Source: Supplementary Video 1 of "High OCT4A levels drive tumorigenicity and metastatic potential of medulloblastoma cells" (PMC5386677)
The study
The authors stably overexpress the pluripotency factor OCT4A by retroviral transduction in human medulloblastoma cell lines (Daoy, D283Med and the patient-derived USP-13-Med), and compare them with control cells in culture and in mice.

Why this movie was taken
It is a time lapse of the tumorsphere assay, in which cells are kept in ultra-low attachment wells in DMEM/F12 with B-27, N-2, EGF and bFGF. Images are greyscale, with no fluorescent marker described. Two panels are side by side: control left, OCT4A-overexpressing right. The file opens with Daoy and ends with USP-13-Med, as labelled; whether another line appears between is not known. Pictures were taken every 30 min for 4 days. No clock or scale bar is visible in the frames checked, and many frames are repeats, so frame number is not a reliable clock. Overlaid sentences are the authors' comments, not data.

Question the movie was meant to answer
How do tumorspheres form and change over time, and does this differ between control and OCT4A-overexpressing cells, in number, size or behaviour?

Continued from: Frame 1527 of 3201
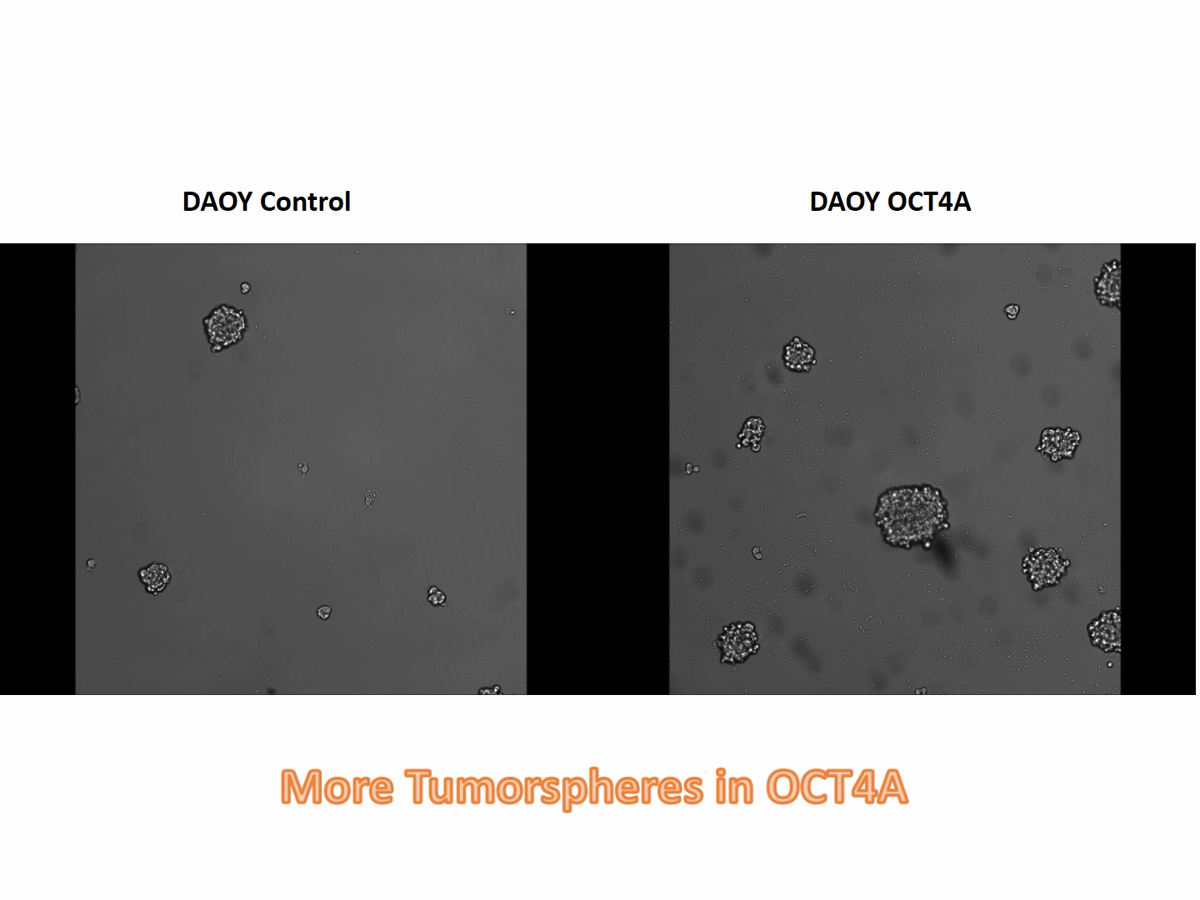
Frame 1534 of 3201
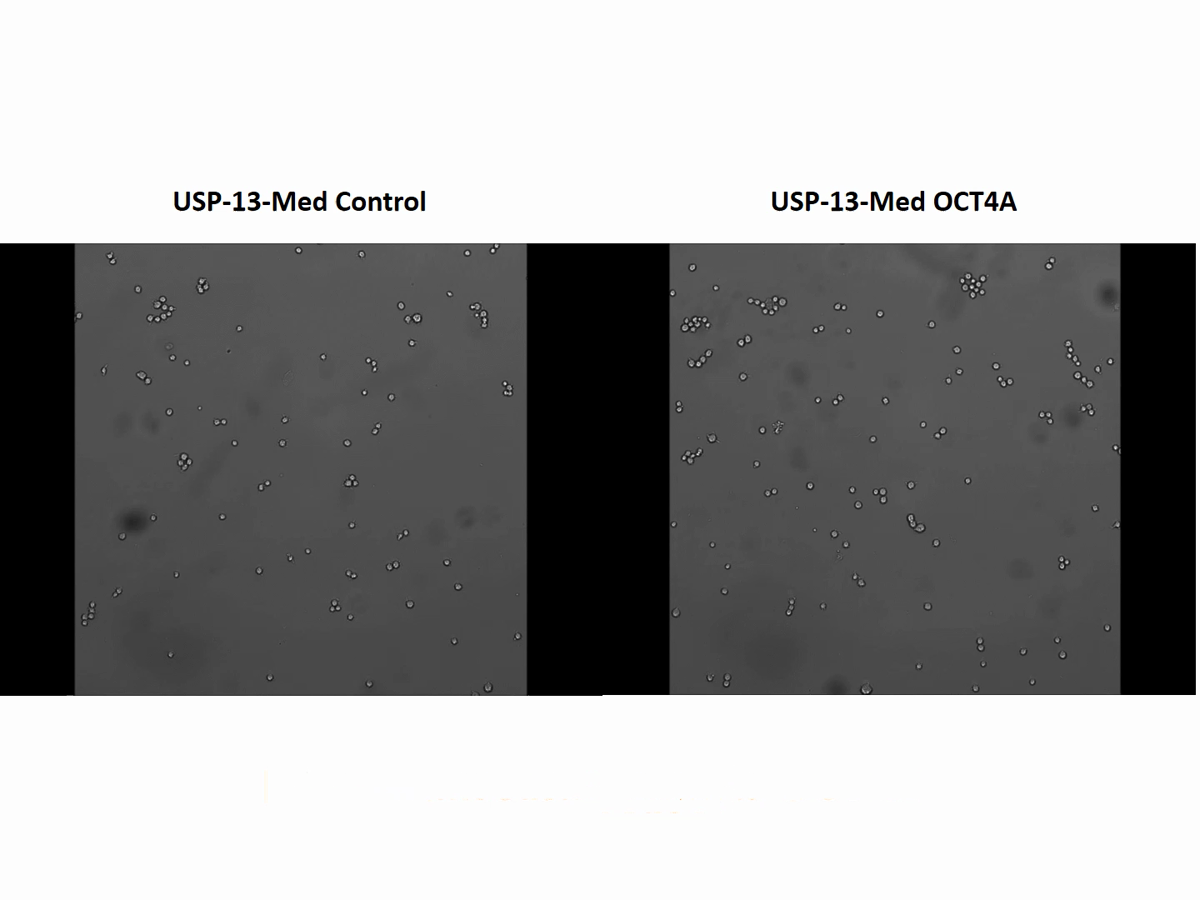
The system is now a second tumour, the patient-derived USP-13-Med cells, back at the start of the assay; the Daoy spheres did not change before the switch, so no sphere has broken up. Repeating the test in another genetic background asks whether any OCT4A effect is general or particular to Daoy.

Both USP-13-Med populations are rounded and unspread, as expected without adhesion to the plastic. Most cells are singles or pairs, with some short chains and loose groups whose members keep separate outlines, so contacts have not compacted. These groups could be leftovers from dissociation or the first collisions.

The OCT4A field looks somewhat more crowded and holds the largest group, a loose rosette of about a dozen cells, though the controls also have small clusters. This is probably uneven seeding or settling rather than an OCT4A effect, but it matters: closer cells meet more often, so a head start in density could by itself yield more or larger spheres.

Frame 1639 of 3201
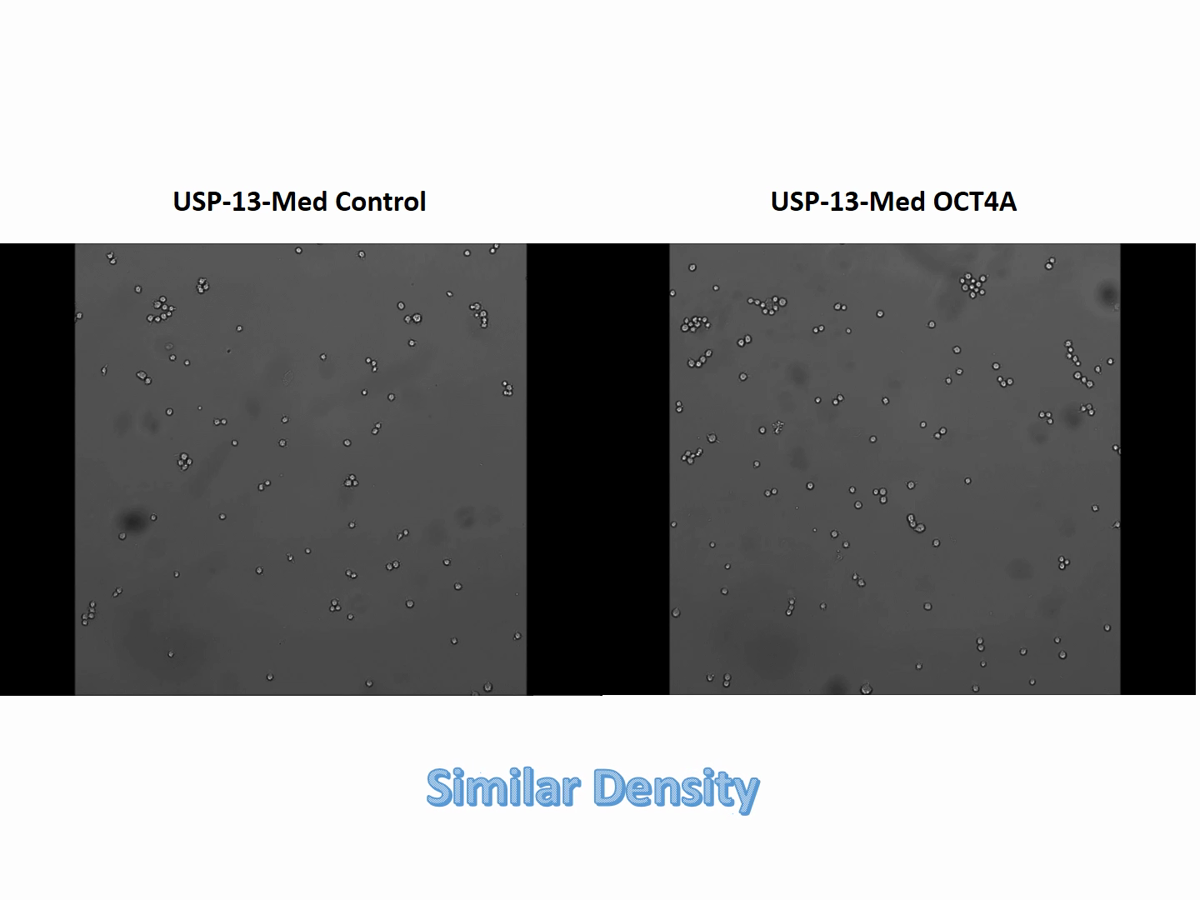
Neither USP-13-Med population changes over this interval. Every single, pair and loose group keeps its place and outline in both conditions, including unattached cells that should drift in liquid, so this is almost certainly the starting image held on screen. It carries no information about how fast these cells meet, stick or divide.

The authors' "Similar Density" comment describes this starting state, and it holds in the sense that both populations are sparse and mostly single cells. The OCT4A cells still look moderately more numerous and more often grouped, however, so my caution about a head start stands. Collision frequency rises steeply with density, and a small excess of neighbours could probably speed aggregation without any change in adhesion, survival or self-renewal. A later difference in sphere number or size would point to OCT4A more convincingly if it clearly exceeded this initial imbalance.

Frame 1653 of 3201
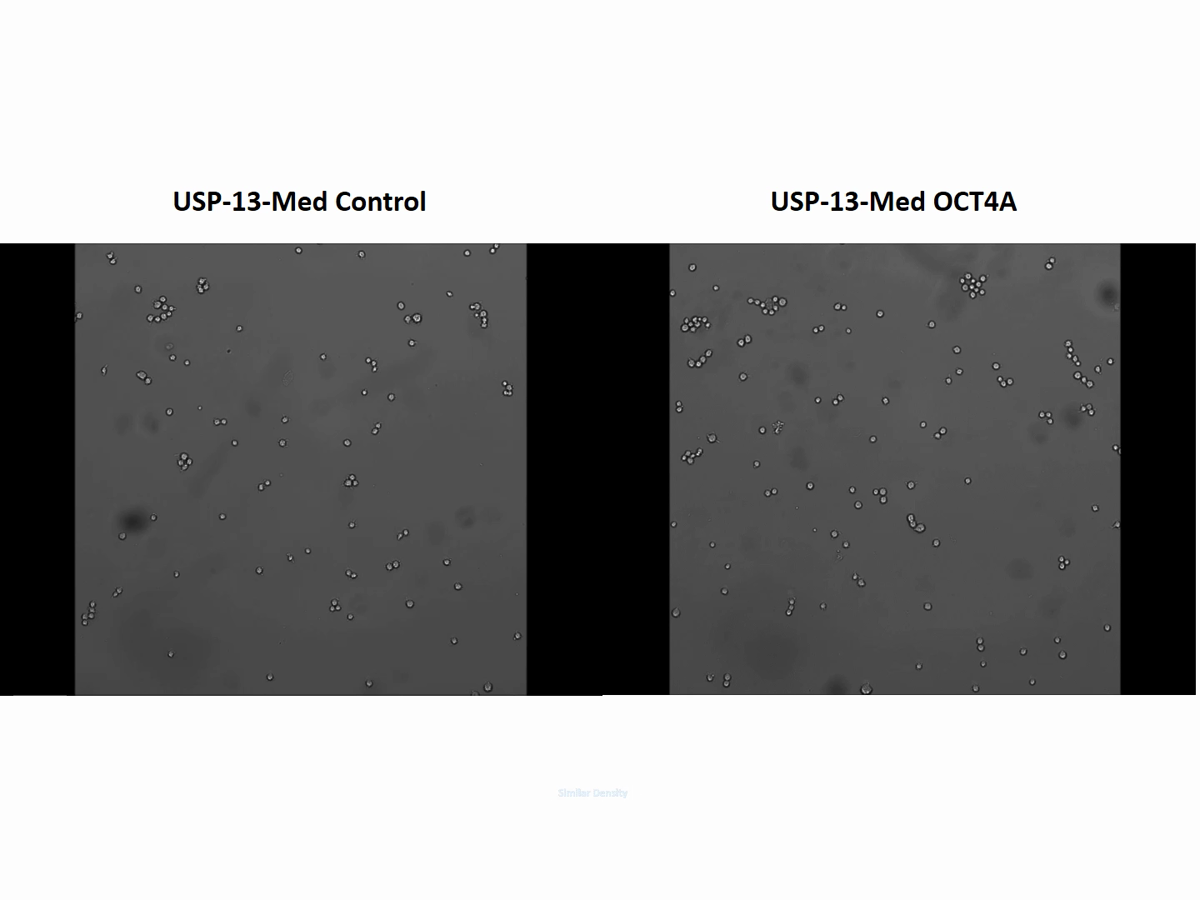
Neither USP-13-Med population has begun to aggregate. Every single cell, pair and loose group in both conditions keeps its place and outline while only the authors' comment fades, so this is still the held starting image and says nothing about the cells' motility, adhesion or division.

The baseline does limit what pairs can tell us later. Touching doublets and triplets are already common in both populations, and a still image cannot show whether they are sisters from a recent division, partners that met by chance, or cells never separated during dissociation. A sphere that later grows from such a group therefore need not be clonal, and sphere number alone would be a weak measure of self-renewal by individual cells.

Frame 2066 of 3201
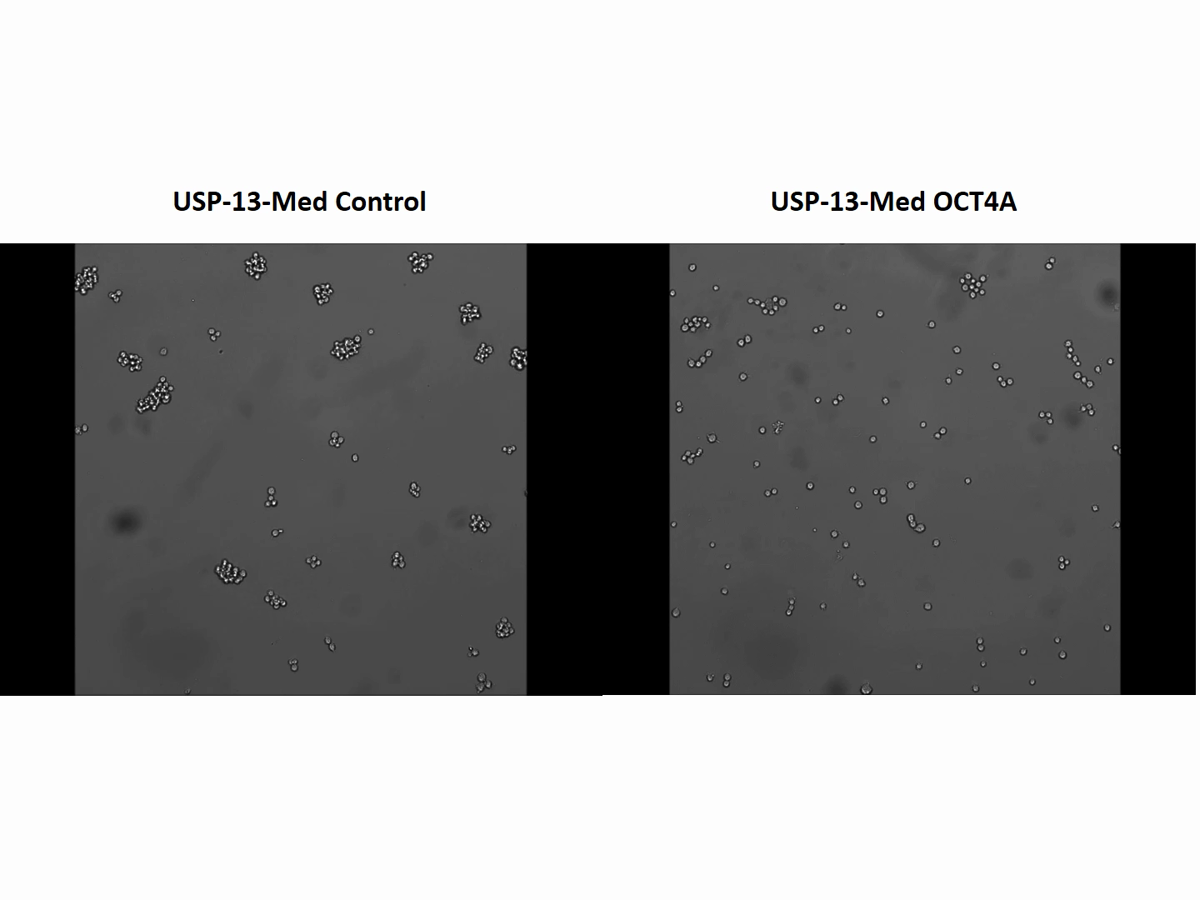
The USP-13-Med control cells now divide and gather into grape-like clusters. Division is directly visible: about ten isolated single cells turn into touching pairs in place and stay paired, with no neighbour close enough to have joined them. Singles and pairs dwindle overall while rounded groups grow gradually, reaching roughly ten to twenty-odd cells. The group marked "Expansion" captures a neighbouring pair just before its label, then grows to about a dozen near the same spot, so sticking and probably division both feed it.

Visible cells rise from about 90 to 170, so regrouping the starting cells cannot explain the gain. Clusters also appear at the upper and side margins, so drift into view matters too. Late on, two small neighbouring groups in the lower part of the field touch and become one elongated, then curved, cluster, and another pair of groups joins the same way.

Individual cells remain sharply distinct and the elongated groups have not rounded up, so adhesion or cortical tension may be weaker than in the Daoy spheres, or these clusters may simply be younger. The OCT4A cells remain at their starting positions, evidently held, so no comparison is possible.

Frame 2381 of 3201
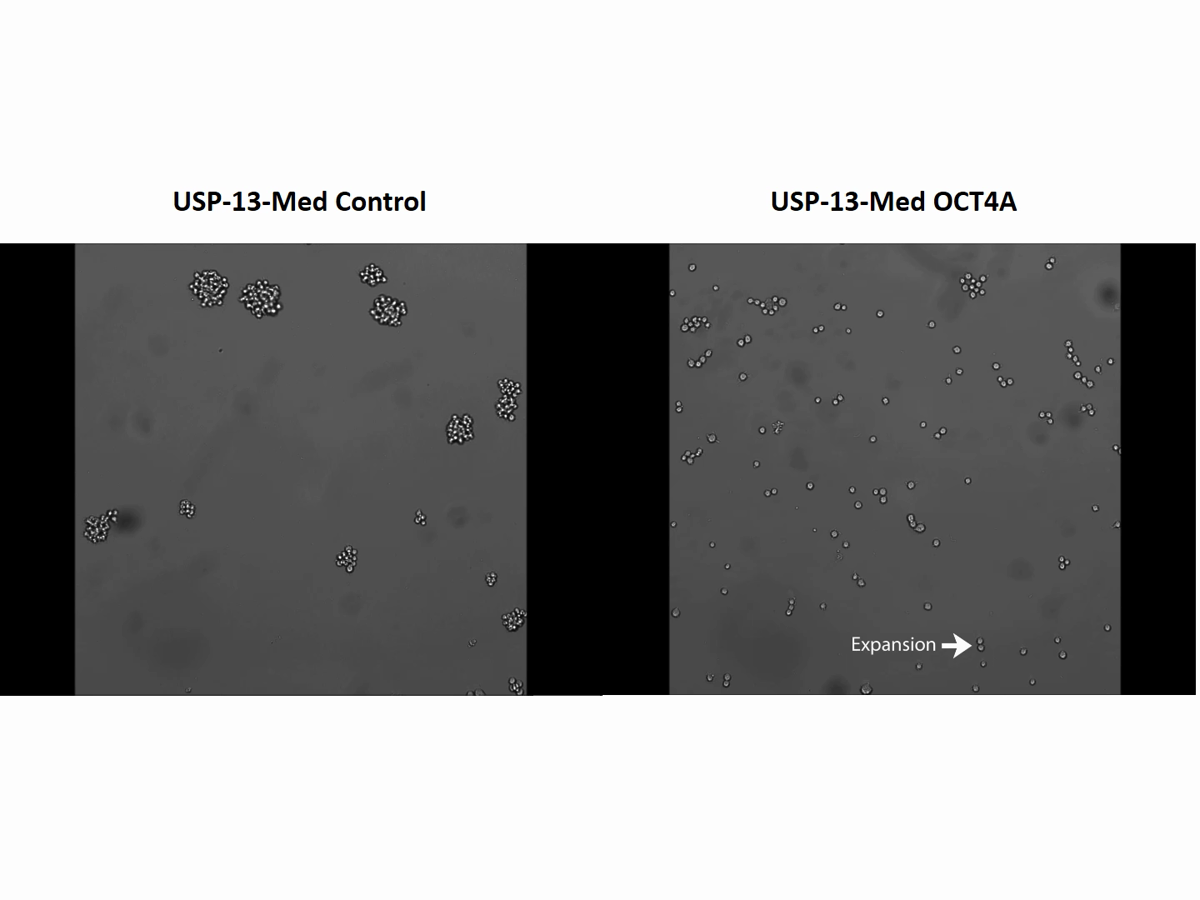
The USP-13-Med control clusters are fusing and rounding up into tumorspheres. The group marked "Fusion" meets the small cluster just below it: the two join by a narrow neck, which then fills to leave one larger body. Nearby, small groups of a few cells disappear beside a big cluster, apparently joining it; the last stretches it into a bump before it becomes rounder. Late on, two neighbouring groups near the side margin join end to end as a two-lobed body that has not yet rounded. Adhesion probably makes each joint before cortical tension rounds it.

This rounding weakens my suggestion that these cells adhere less well than Daoy; the earlier clusters were probably just younger. Cells still stand out individually, so compaction remains limited.

Many clusters shift together up and across the field while the fixed blurred shapes stay put, suggesting that fluid carries them into collisions. One large sphere enters from the side margin, others leave past the upper one and the lower field empties, so gradual growth could include division, but it cannot be separated from import and merging.

The OCT4A cells are still held at their start; "Expansion" marks a tiny group that has not yet grown.

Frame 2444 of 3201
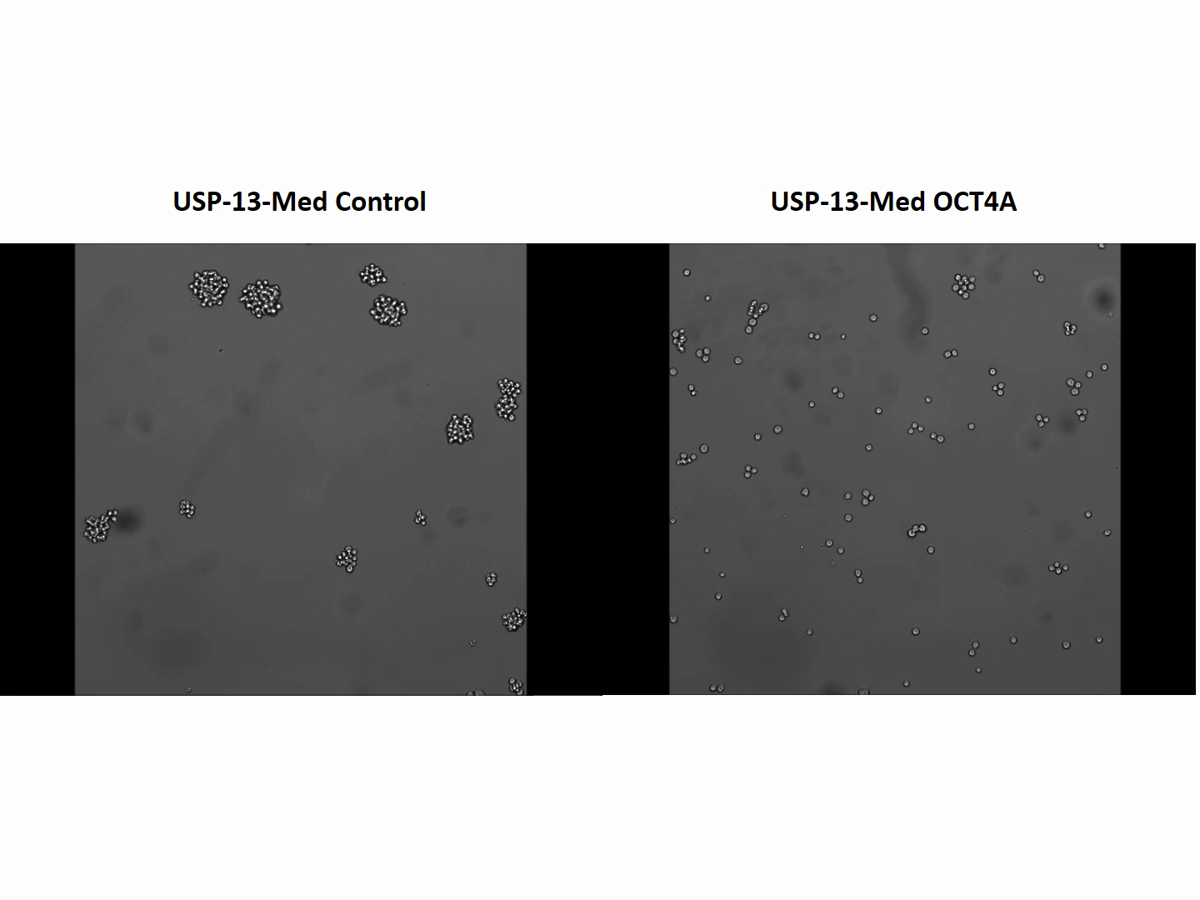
The OCT4A USP-13-Med cells have started the assay, and their first response is to pull loose chains into tighter groups, as the Daoy cells did. The string of four or five cells near the side margin apparently folds into a compact knot, and the open chain of about ten near the upper margin becomes a shorter, denser cluster. Cell-cell adhesion probably draws neighbours into more contacts while cortical tension shortens the group. The rosette and many triplets stay much as they were.

Growth is not yet evident: free cells remain common, and the pair marked "Expansion" still appears to be two cells with a single just below. A triplet in the lower field now appears to have a fourth member, through division or capture.

Most cells shift slightly together with the fixed blurred shapes, so this part is field movement rather than motility. The controls are now held late in their course, so their larger spheres are no evidence that OCT4A slows aggregation.

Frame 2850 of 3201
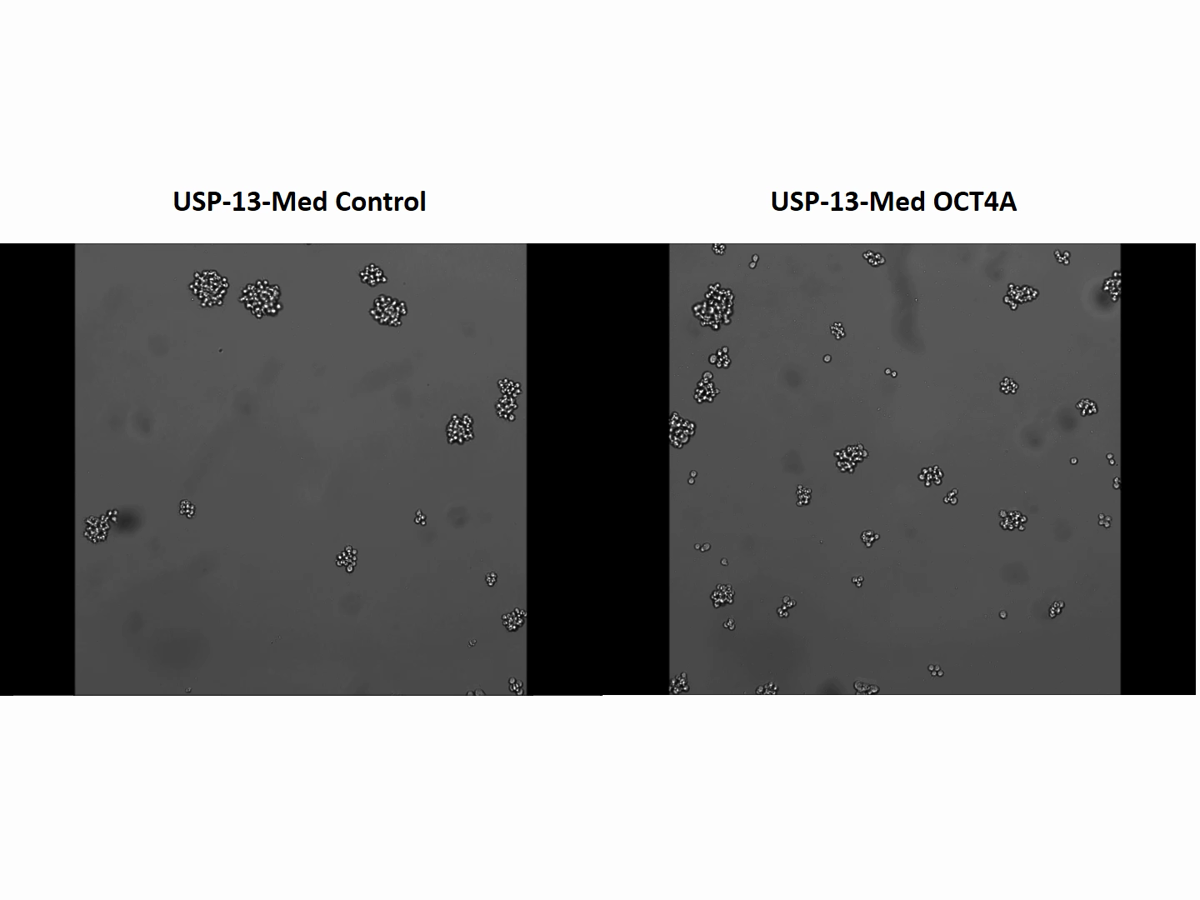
The OCT4A USP-13-Med cells now build clusters by the route their controls took: cells divide, free cells dwindle, and neighbouring groups merge. Division is seen directly. About ten isolated single cells become touching pairs in place, one passing through a stretched dumbbell, and the pair marked "Expansion" becomes three and then four cells while the nearest single stays apart.

Merging is seen too. At the "Fusion" mark, two small groups touch as a notched doublet and then become one group of about fifteen. The largest body starts when the small knot near the side margin joins a cluster entering there; it later becomes lobed, then contracts into a rounder mass of several dozen cells, fitting adhesion first and tension-driven rearrangement after. The central group begins as two small groups that join, then grows gradually to more than twenty cells.

Visible cells rise from about 120 to 220, so division clearly contributes alongside sticking and import.

OCT4A clusters are now more numerous than in the held control view, but most are smaller. The fairer comparison is with the same step of the control series, which had about 20 groups of three or more cells against about 25 here. Given the denser OCT4A start, this is at most weak support for an OCT4A effect.

